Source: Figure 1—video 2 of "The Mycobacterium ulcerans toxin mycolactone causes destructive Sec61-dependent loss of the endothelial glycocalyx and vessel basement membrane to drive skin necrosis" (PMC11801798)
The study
The authors expose cultured primary human endothelial cells to mycolactone, a toxin that acts on the Sec61 translocon (the channel through which many proteins enter the endoplasmic reticulum), and examine cell shape, attachment, migration, permeability and protein content.

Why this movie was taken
It is the solvent control for a matching movie of toxin-treated cells. Primary human dermal microvascular endothelial cells (HDMECs) in static culture were given 0.02% DMSO only, with no toxin. It is a single panel of unlabelled, greyscale transmitted-light images from a zenCELL Owl microscope inside the incubator; there are no fluorescent markers. Images were taken every 30 min for 48 h. The elapsed time is printed in red at lower right (the last stamp reads "1d:24h:00min", taken here as 48 h), and a ruler at lower left runs to about 600 µm. The first frame is darker than the last, and its stamp is only partly visible.

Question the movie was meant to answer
How do the shape, attachment and coverage of these cells behave over two days in solvent alone?

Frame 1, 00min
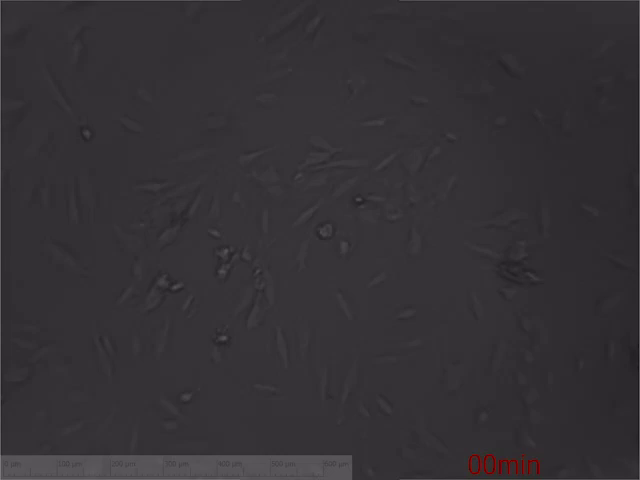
These are human dermal microvascular endothelial cells, the cells that line the small vessels of the skin. Each one grips its substrate through integrins bound to matrix proteins, and an actin cytoskeleton pulling on those adhesions sets its shape. Neighbours join through VE-cadherin and other junction proteins, and in a vessel this makes a continuous barrier. Integrins, cadherins and secreted matrix all enter the ER, many of them through Sec61, so attachment depends on continued supply through that channel. Mycolactone would challenge that supply, but these cells receive only DMSO, so the movie sets the baseline for shape and attachment over two days.

At the start most visible cells are attached and spread as spindles or narrow polygons, roughly 40–90 µm long, some aligned side by side in small groups. Coverage looks incomplete, with apparent gaps between cells, most obvious toward the right; because this frame is dark and thin lamellae give little contrast, some of that space may hold flat cells. A few compact, refractile bodies sit singly or in clumps among the spread cells. They are probably loosely attached, dying or dividing cells, or debris, and one frame cannot separate these. The culture therefore starts adherent but apparently subconfluent, with room to migrate and divide.

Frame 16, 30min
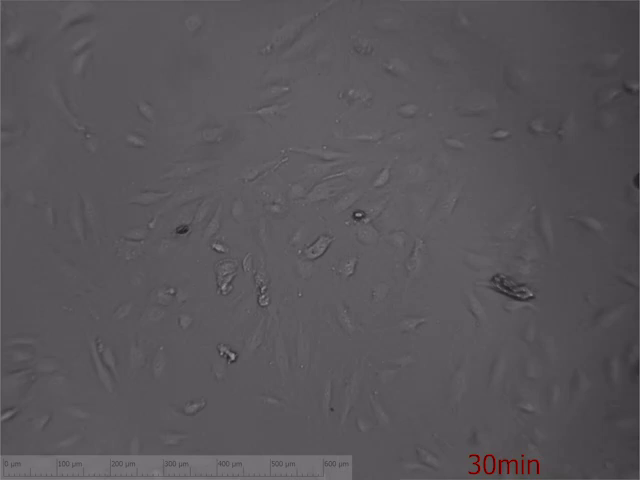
The endothelial monolayer stays attached over this first half hour in solvent, with no sign of general retraction or rounding. Most landmarks shift together by roughly 25 µm, so that common displacement is movement of the field, not coordinated migration. The sharper, brighter view now reveals broad, faint cell bodies and fine extensions between the spindles, particularly in the centre, so part of the apparent empty space holds thin, well-spread cells. The sparse region at right still looks incompletely covered.

One compact central cell now has an elongated, curved outline, about 50 µm long. It may be spreading as actin-driven protrusions form new integrin adhesions, although the focus change could exaggerate this. A small dark body stands out left of centre; a blurred dark patch already lay there between the cells at the start, so it is more likely attached debris or a dense cell remnant coming into focus than a new arrival. The refractile clumps largely persist. Such isolated bodies do not indicate loss of attachment across the population.

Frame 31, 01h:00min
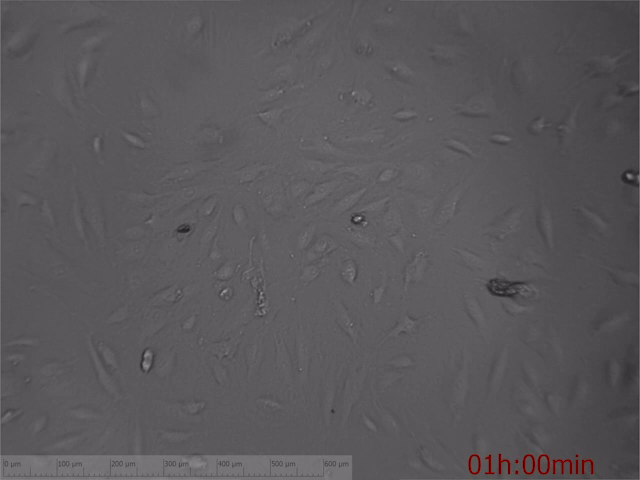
The endothelial cells remain attached and are remodelling individually, with no population-wide retraction in solvent. Fixed landmarks barely move this time, so these shape changes are more likely real. The curved central cell has lost its sharp, refractile outline and lies flatter, which supports the earlier suggestion of spreading. To its lower right, a star-shaped cell extends several pointed processes, consistent with actin-driven protrusions testing the substrate while older adhesions release.

The refractile clump at lower left of centre is no longer evident, and a low, spread cell with fine processes lies near its former site. The clump may have flattened, or may have lifted away and exposed that cell. Farther left, a bright, thick-edged body about 45 µm long has appeared, possibly a cell contracting or dividing, or a detached cell that settled there; 30 min sampling cannot decide. The large clump at right has changed outline but stays in place, so it may be loosely anchored. Gaps remain, with no clear gain in coverage.

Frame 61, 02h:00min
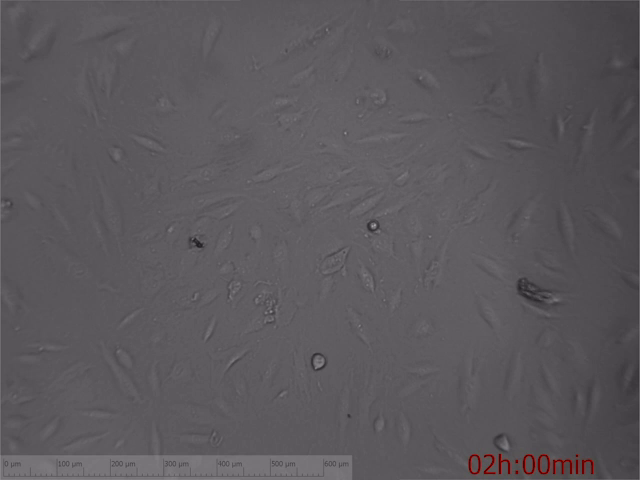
The endothelial cells keep changing shape and at least one divides, while the population stays attached and spread; the whole field has shifted by about 30 µm, so common displacement is not migration. The bright body at lower left is replaced at 1.5 h by two smaller, low cells lying end to end at its site, so it was most likely a mitotic cell that completed cytokinesis and whose daughters respread.

The star-shaped cell has lost its points and now looks lower and blunter, suggesting that its protrusions were transient. To the upper right, a compact oval cell has lengthened into a pointed spindle, as expected when actin-driven extensions anchor at opposite ends. Near the curved central cell's site, a sharply outlined, pointed cell now stands out. If it is the same cell, its earlier flattening was part of a reversible cycle rather than one-way spreading.

Two new compact bodies lie farther right, one round and about 25 µm across. Either could be rounding for mitosis, dying or arriving from the medium. Coverage shows no clear change.

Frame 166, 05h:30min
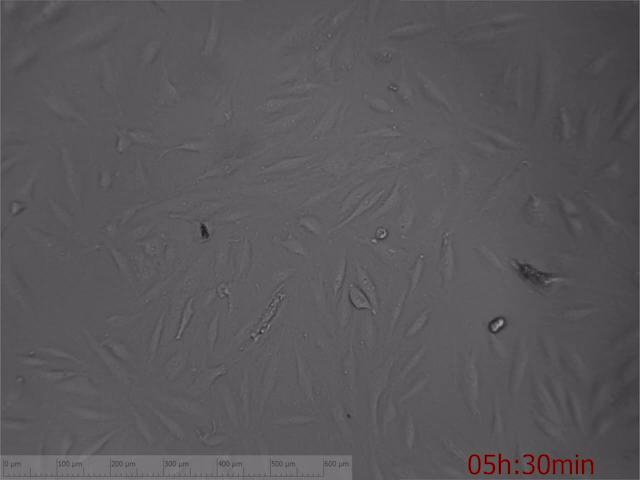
The endothelial cells stay attached, keep cycling between compact and spread shapes, and are dividing. A small fixed spot has held position, so these changes belong to the cells. Round, bright-edged bodies appear singly at scattered sites, usually for one sample, and several give way to pairs. The round body at 2 h is followed by low, pale cells side by side at its site by 3 h. One below centre at 3.5 h is two pale cells at 4 h, which then move apart, and one at right at 5 h is two adjoining low cells by 5.5 h. That sequence is mitotic rounding, cytokinesis and respreading. The latest, at right, has two lobes and may be in cytokinesis.

The pointed central cell contracted into a knobbly body by 2.5 h, was a smooth oval at 3 h and was flattening again by 3.5 h, with a second, paler cell against it. Cortical actomyosin contraction followed by renewed adhesion would explain this, though division cannot be excluded. The former star-shaped cell became low and round, then an oval, then a spindle by 4.5 h.

The granular clump left of centre stretched into a row about 100 µm long, mostly after 4 h, so it probably lies in or on a live elongating cell. More slender, aligned spindles occupy the centre, but gaps remain.

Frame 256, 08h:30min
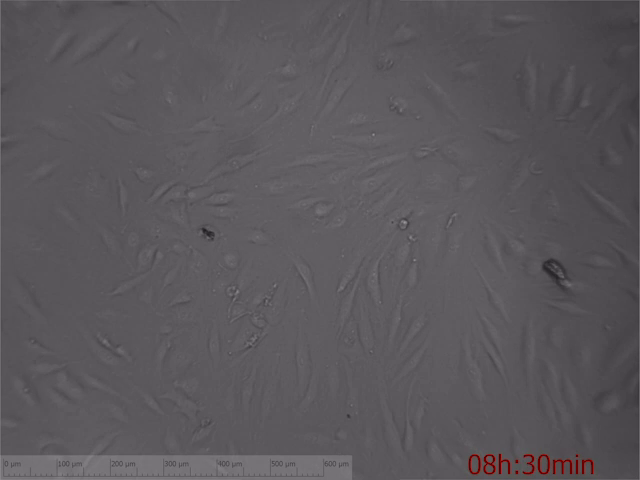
The endothelial cells remain attached and are dividing as well as remodelling. The two-lobed body at right was replaced within 30 min by a low, round cell beside a short spindle, as expected when daughters respread after cytokinesis. Near the top left, a spread cell rounds up at 7 h and is two small, pale cells at 7.5 h, which separate by 8 h. A round cell near the lower edge shows two dark bars inside at 7 h, probably chromosome masses separating, and low cells lie at its site by 7.5 h. A bright lens-shaped cell at lower left at 8 h has become two compact halves. Not every compact body gives a clear pair, including a two-lobed one near the persistent refractile body.

The cell carrying the granular row stayed long until 7 h. A smooth rounded body then bulged at its upper end by 7.5 h, looked two-lobed at 8 h and has now flattened, leaving the granules in two groups. Division would explain this, but so would a neighbour rounding on top of it.

The large dark clump has shortened, turned and moved rightward relative to a fixed spot, so a live, contracting cell may be carrying it. Cells in the lower half remain aligned in fans, with no clear gain in coverage.

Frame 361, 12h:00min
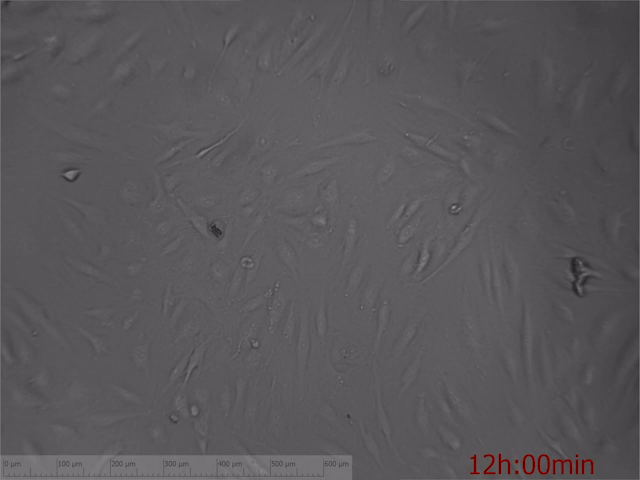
The endothelial cells stay attached, crawling and dividing, still with no general retraction. Toward the upper left, a flat, star-shaped cell becomes two bright bodies at 10 h; at 10.5 h two low, round cells sit about 55 µm apart, joined by a thin thread, and both are spreading by 11 h. That is cytokinesis with the daughters crawling apart. Below the dark body left of centre, two adjacent bright bodies at 10.5 h are gone by 11 h, with elongated cells in their place, which fits the same course.

The compact refractile body right of centre travels about 100 µm, while the small fixed spot does not move and the granular clump near the top barely does. Its steady pace after 9 h, near 30 µm/h, suggests that a crawling cell carries it by actomyosin-driven traction, or that it is itself a cell.

The dark clump at far right turns upright and moves about 40 µm; straight, tapering processes now fan from it, which strengthens the idea of a live cell beneath. The dark body left of centre now appears enclosed by a cell outline, so it may be cell-borne or internalised debris.

A new bright, angular body at far left may be rounding or detaching. Long spindles persist, and coverage shows no clear gain.

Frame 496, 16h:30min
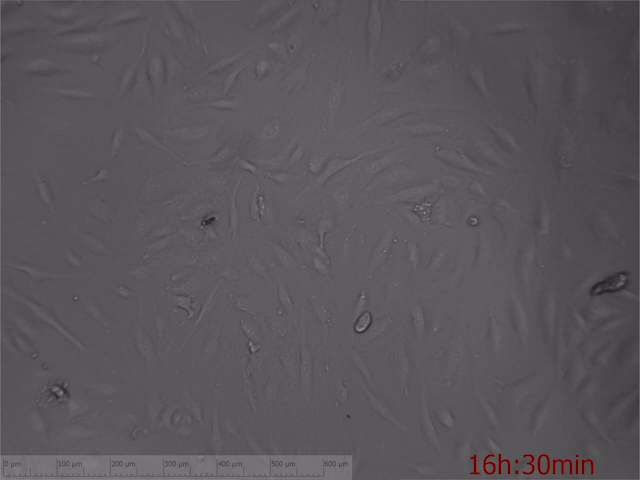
The endothelial cells stay attached and keep dividing one at a time, with no population-wide retraction. The angular body at far left is two low cells joined by a curved bridge at 12.5 h, and they have moved apart by 13 h. Beside the dark clump, a bright oval cell at 13 h is two adjoining pale cells at 13.5 h. At right, a round, refractile body about 30 µm across at 13.5 h has two unequal lobes at 14 h, and by 14.5 h low cells of unequal size lie near its site. Unequal cytokinesis fits, though blebbing or loss of one lobe remains possible.

The central cell that contracted and respread in the first hours, now broad and granular, starts to pull in at 15.5 h and is a smooth oval about 40 µm long. It could be rounding for mitosis or simply contracting again.

The dark clump at far right lost its tapering processes by 15 h and became compact while moving about 55 µm, consistent with an attached cell releasing adhesions and contracting. The compact refractile body slowed to a net 9 µm/h, so its earlier steady pace was temporary.

New granular material lies at lower left, probably a dying cell or settled debris, and in a spread cell right of centre, perhaps vesicles or engulfed fragments. Coverage shows no clear gain.

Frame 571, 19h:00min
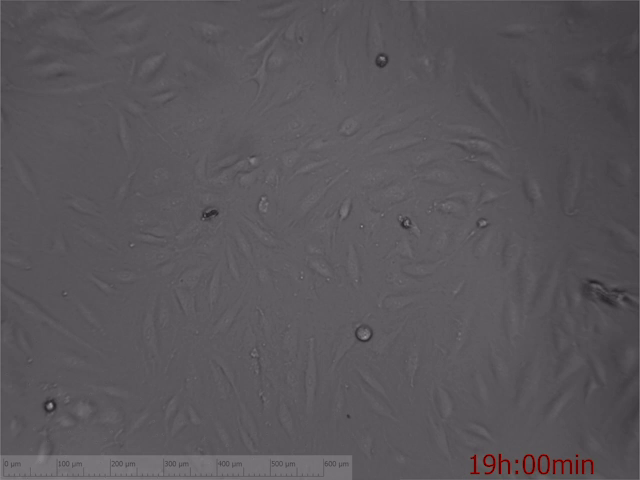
Most endothelial cells stay attached, but a few seem to be dying, as expected at a low rate in any primary culture. Three granular cells collapse into dark, compact bodies about 20–25 µm across: one at lower left by 17 h, one near the top at 17.5 h, and one right of centre, which shrinks from 17 h with small fragments beside it. Stepwise shrinkage without respreading suggests apoptosis, in which caspase-activated actomyosin contracts and blebs the cell, though debris-laden cells could also retract.

The oval body below centre, the broad granular cell of earlier hours, rounded up by 17.5 h and has stayed so. With more than 2 h in a compact form and no division, an ordinary mitosis becomes less likely; mitotic delay or a lasting contraction with partial loss of adhesion fits better.

The far-right clump lengthens and frays again from 17 h, so its compaction was reversible. The small refractile body now sits at the end of a tapering process, supporting its attachment to a live cell. Elsewhere, spindles remain spread in arcs and fans, with no general retraction or clear coverage gain.

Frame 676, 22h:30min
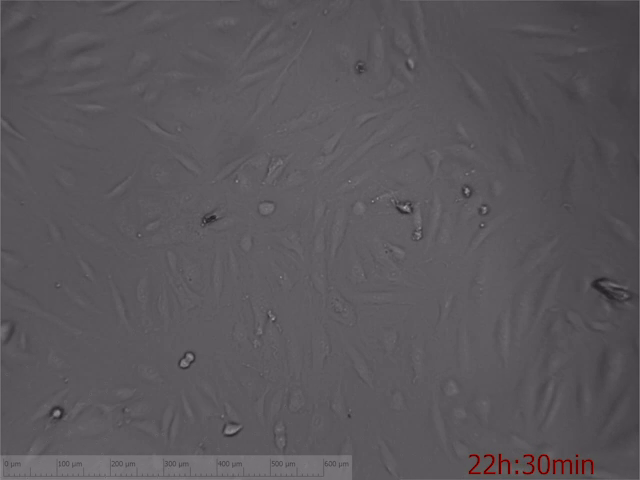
Endothelial cell death and division now run side by side, while the population stays attached and spread. Right of centre, two more cells turn granular, each about 80 µm long. One, seen at 20 h, collapses into a compact body within 30 min; the other, seen at 19.5 h, shrinks more gradually, leaving beaded strands like retraction fibres or fragments. Apoptosis fits both, perhaps promoted by local stress or released contents. The earlier dark body beside them loosens and ends up at the tip of a low, elongated cell, possibly being engulfed; endothelial cells are known to take up apoptotic cells (PMC5712531).

The round cell below centre enlarged by 19.5 h, flattened into a star by 20 h and is again a single broad, granular cell with no visible daughter. Delayed mitosis, mitotic slippage or reversible rounding remain possible. Paired round bodies at lower centre lasted one sample, replacing a single spindle, and a new two-lobed body at lower left has the same look; both fit cytokinesis. The far-right clump is compact again.

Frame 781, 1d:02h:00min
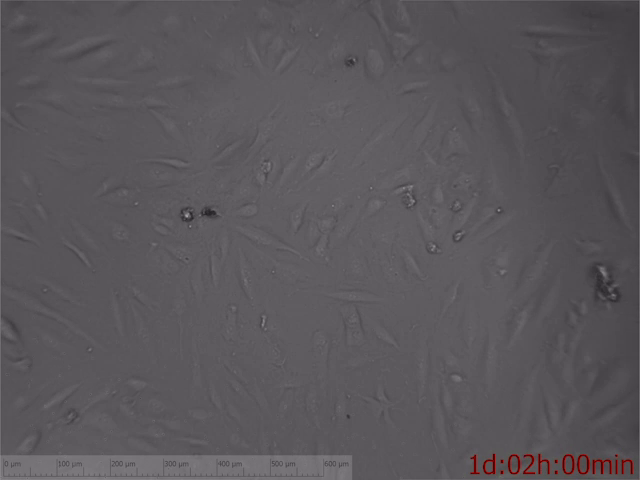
The endothelial population keeps losing single cells while its neighbours stay attached and divide. Beside the long-lived dark body left of centre, a spread cell turns granular by 24 h and contracts into a compact body about 25 µm across by 25 h, where it remains. That sequence again fits apoptosis: caspase-driven blebbing and shrinkage.

Division goes on at scattered sites. The two-lobed body at lower left was gone by 23 h. A round cell at lower centre at 23.5 h is two small, low cells at 24 h, which then part; two more bright bodies, near the top and at lower right, each give way to a pale pair between 25.5 and 26 h. A two-lobed body above the granular cluster, present only at 24 h, fits the same course.

The remains elsewhere are not static. Right of centre, a dark compact body loosens into a granular cluster by 24 h, then condenses again at a cell edge. One nearby body travels with the tip of its elongated cell, and another moves about 45 µm in the last hour. Carriage or engulfment by live neighbours is likely, though rounded live cells could also respread.

The far-right clump gains a tapering process around 25 h and loses it by 26 h, which again suggests reversible adhesion. Coverage shows no clear gain or general retraction.

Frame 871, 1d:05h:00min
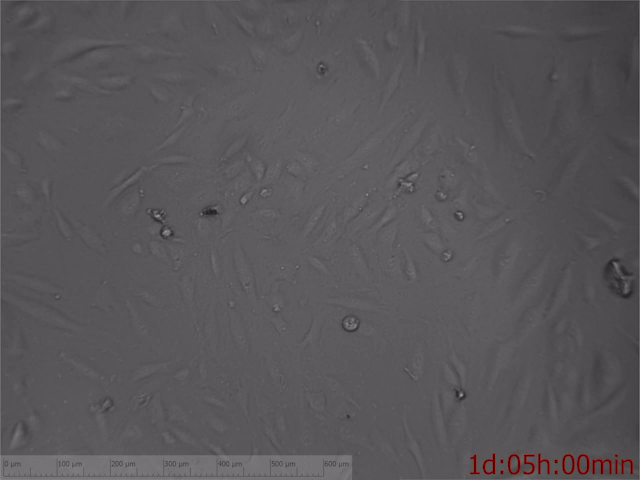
Endothelial cells go on dying one at a time while others divide, and one death seems to pass beyond apoptosis. At lower centre, the broad granular cell that had rounded for hours without dividing and respread at 20 h is replaced by a cluster of blebs at 28 h. The cluster persists for 30 min, then becomes a single smoother sphere about 30 µm across. Blebbing driven by actomyosin, followed by loss of membrane integrity and swelling (secondary necrosis), would explain this; bleb retraction by a living rounded cell cannot be excluded. A failed mitosis could have doomed this cell, but nothing here reports its DNA. At lower right of centre, another cell turns granular by 28 h and shrinks to a dark body about 20 µm across, beside still-spread spindles. At left, a beaded row about 70 µm long appears at 27 h and contracts into a clump, probably a third death.

The compact body beside that row moves about 50 µm while the fixed spot stays put, so neighbours probably carry the remains. A round body toward the upper left at 27 h is two low cells at 27.5 h and two parallel spindles at 28 h, and one at lower left at 28 h is a pale pair at 28.5 h, so mitosis continues. Most cells remain spread, with gaps but no general retraction.

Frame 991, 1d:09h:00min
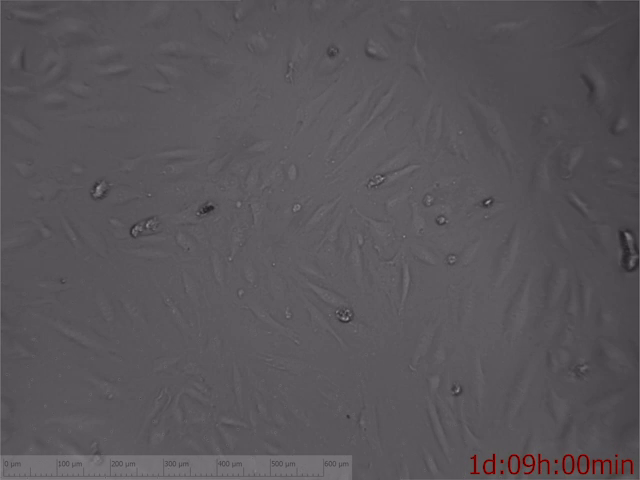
Endothelial cells keep dying singly while their spread neighbours crawl and probably gather the remains. At lower centre, the smooth sphere persists to 30 h, turns irregular and granular by 31 h, and by 33 h is still a dark, coarse body about 30 µm across. Its failure to respread favours secondary necrosis over bleb retraction by a living cell, though membrane rupture cannot be seen directly. Right of centre, a cell fragments at 30 h and condenses within an hour into a small dark body that stays, fitting rapid apoptosis. Granular bodies new at 33 h, at lower right and at left, may be further deaths.

Near the lower edge, a cell rounds at 30.5 h with dark bars inside, as expected of condensed chromosomes, and is flat again by 31 h, so division has not stopped.

At left, the paired remains join and now lie in a row within one elongated outline, suggesting engulfment. The granular cluster right of centre moves about 60 µm, ending on a spindle cell while the fixed spot stays put, so live traction probably carries it. Nearby, a cell stretches to about 100 µm at 32 h. Most cells stay spread, with no clear coverage change.

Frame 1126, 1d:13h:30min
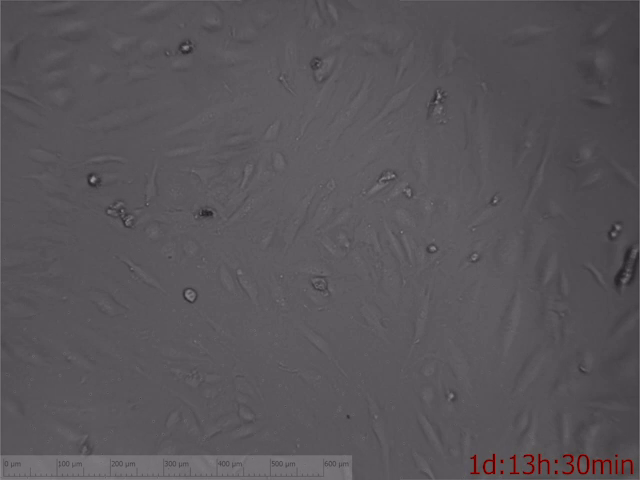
The endothelial cells keep losing individuals while the survivors stay spread, divide, and seem to move and process the remains. Near the top left, a granular cell seen at 36 h condenses by 37.5 h into a dark body with a satellite fragment, again fitting apoptosis. The granular body at lower right compacts within 30 min, and another granular cell, about 65 µm long, stands out above right of centre by 37.5 h.

The coarse former sphere shifts about 70 µm while the fixed spot stays put, then looks paler within an angular cell outline. Engulfment and partial digestion by a neighbour would explain this; respreading remains possible. Right of centre, small bodies travel 40–55 µm in different directions, favouring separate carriage by crawling cells over flow. The left-hand pair had separated by 33.5 h and later regrouped, so they need not share one compartment.

A round body at right at 36 h is replaced by two adjoining low cells at 36.5 h, which fits division; new round and two-lobed bodies at 37.5 h could be mitotic or dying. There is still no general retraction.

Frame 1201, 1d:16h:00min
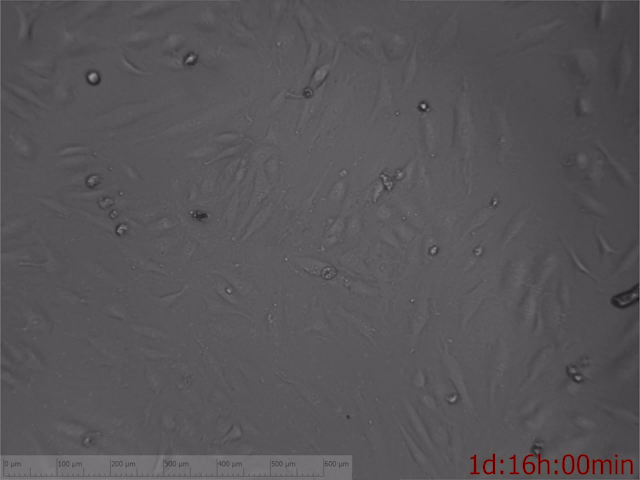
The endothelial cells continue to die singly and divide, while neighbours probably move and engulf the remains. The granular cell above right of centre contracts by 38 h, leaving small fragments, and by 39 h is a smooth dark body about 20 µm across that persists, a rapid apoptosis-like collapse. Two granular clusters appear at lower right between 39 and 39.5 h, probably further deaths.

The round body from 37.5 h becomes two low cells joined by a fine link at 38 h; they lengthen and move apart by 39 h, so it was a mitotic cell. The two-lobed body at right vanishes within the same 30 min, leaving one short spindle near its site; post-mitotic respreading fits, but no second daughter is clear.

The coarse former sphere is now a round granular body inside an elongated, spread cell, which strengthens engulfment over its own respreading. Near the top, another dark body moves about 50 µm to the end of a spindle cell while the fixed spot stays put, again favouring carriage. At left, the clustered remains separate into a row, so they are not held in one compartment.

Most cells stay spread, without general retraction or clear coverage gain.

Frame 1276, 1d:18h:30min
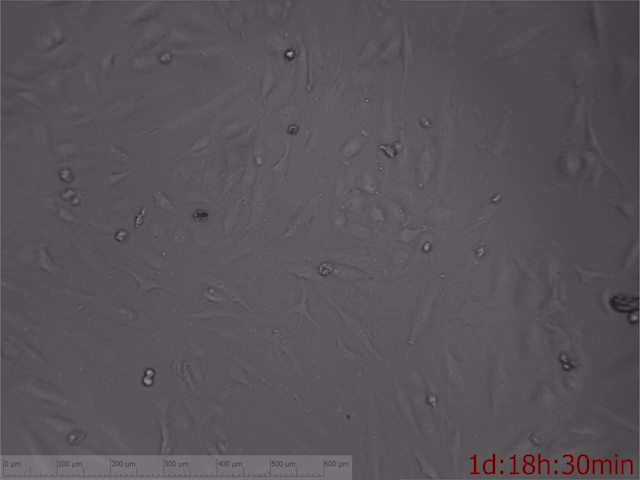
The endothelial cells keep dying singly while survivors crawl, divide and apparently handle the remains. Below centre, a rounded cell at 40.5 h is two pointed daughters by 41 h, and by 41.5 h each has sent out long processes and moved away from the other. Near the top left, a round body at 40 h is also replaced by low cells at 40.5 h, and at right a cell that rounds at 41 h has two lobes at 41.5 h and two spread halves at 42 h. A new two-lobed body at lower left fits cytokinesis.

Near the top, an elongated cell turns granular by 40.5 h, shortens by 41 h and is a dark, persistent body by 41.5 h, again an apoptosis-like collapse. A beaded body, probably another dying cell, appears beside the left-hand remains at 42 h.

There, three bodies shift 50–70 µm in the same direction while the fourth and the fixed spot barely move, suggesting that a cell or adjoining cells carry the three. The dark body near the top that had reached a spindle's end moves another 75 µm or so. The granular former sphere remains inside its spread cell, supporting stable engulfment.

At lower right, one cluster rounds up by 41.5 h, then becomes low and pale, so engulfment or respreading is possible there. Most cells stay spread, without general retraction.

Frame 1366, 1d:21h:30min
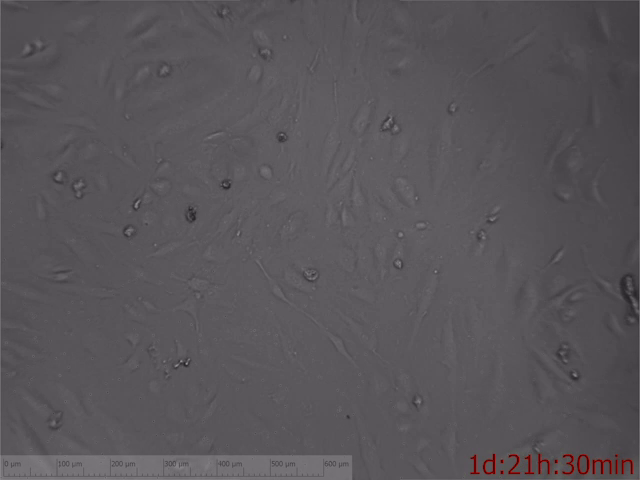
The endothelial cells keep dying singly while attached survivors pull, crawl and divide. At lower left, the two-lobed body is two low cells at 43 h, and both lengthen by 44 h, completing a division. Granular material already lying beside them breaks into a beaded row at 43.5 h and persists, probably a separate cell fragmenting. Left of centre, a granular body appears at 44.5 h and shrinks to a dark body about 20 µm across by 45.5 h, again apoptosis-like.

Farther left, an elongated cell contracts into a bright compact body at 43.5 h, stays compact to 45 h and lies flat and slender again by 45.5 h. No daughters can be followed, so a reversible contraction is at least as likely as mitosis. A new paired bright body near the top left at 45.5 h looks more like cytokinesis.

Right of centre, two refractile bodies at the ends of a faint cell strip close steadily from about 100 to 40 µm apart. Actomyosin shortening of a cell carrying both would explain this better than independent crawling. At lower right, one body separates from its cluster along a spindle. Near the top, a compact dark body becomes low and pale by 44 h, so engulfment or respreading is possible. Centrally, slender cells align end to end; there is still no general retraction.

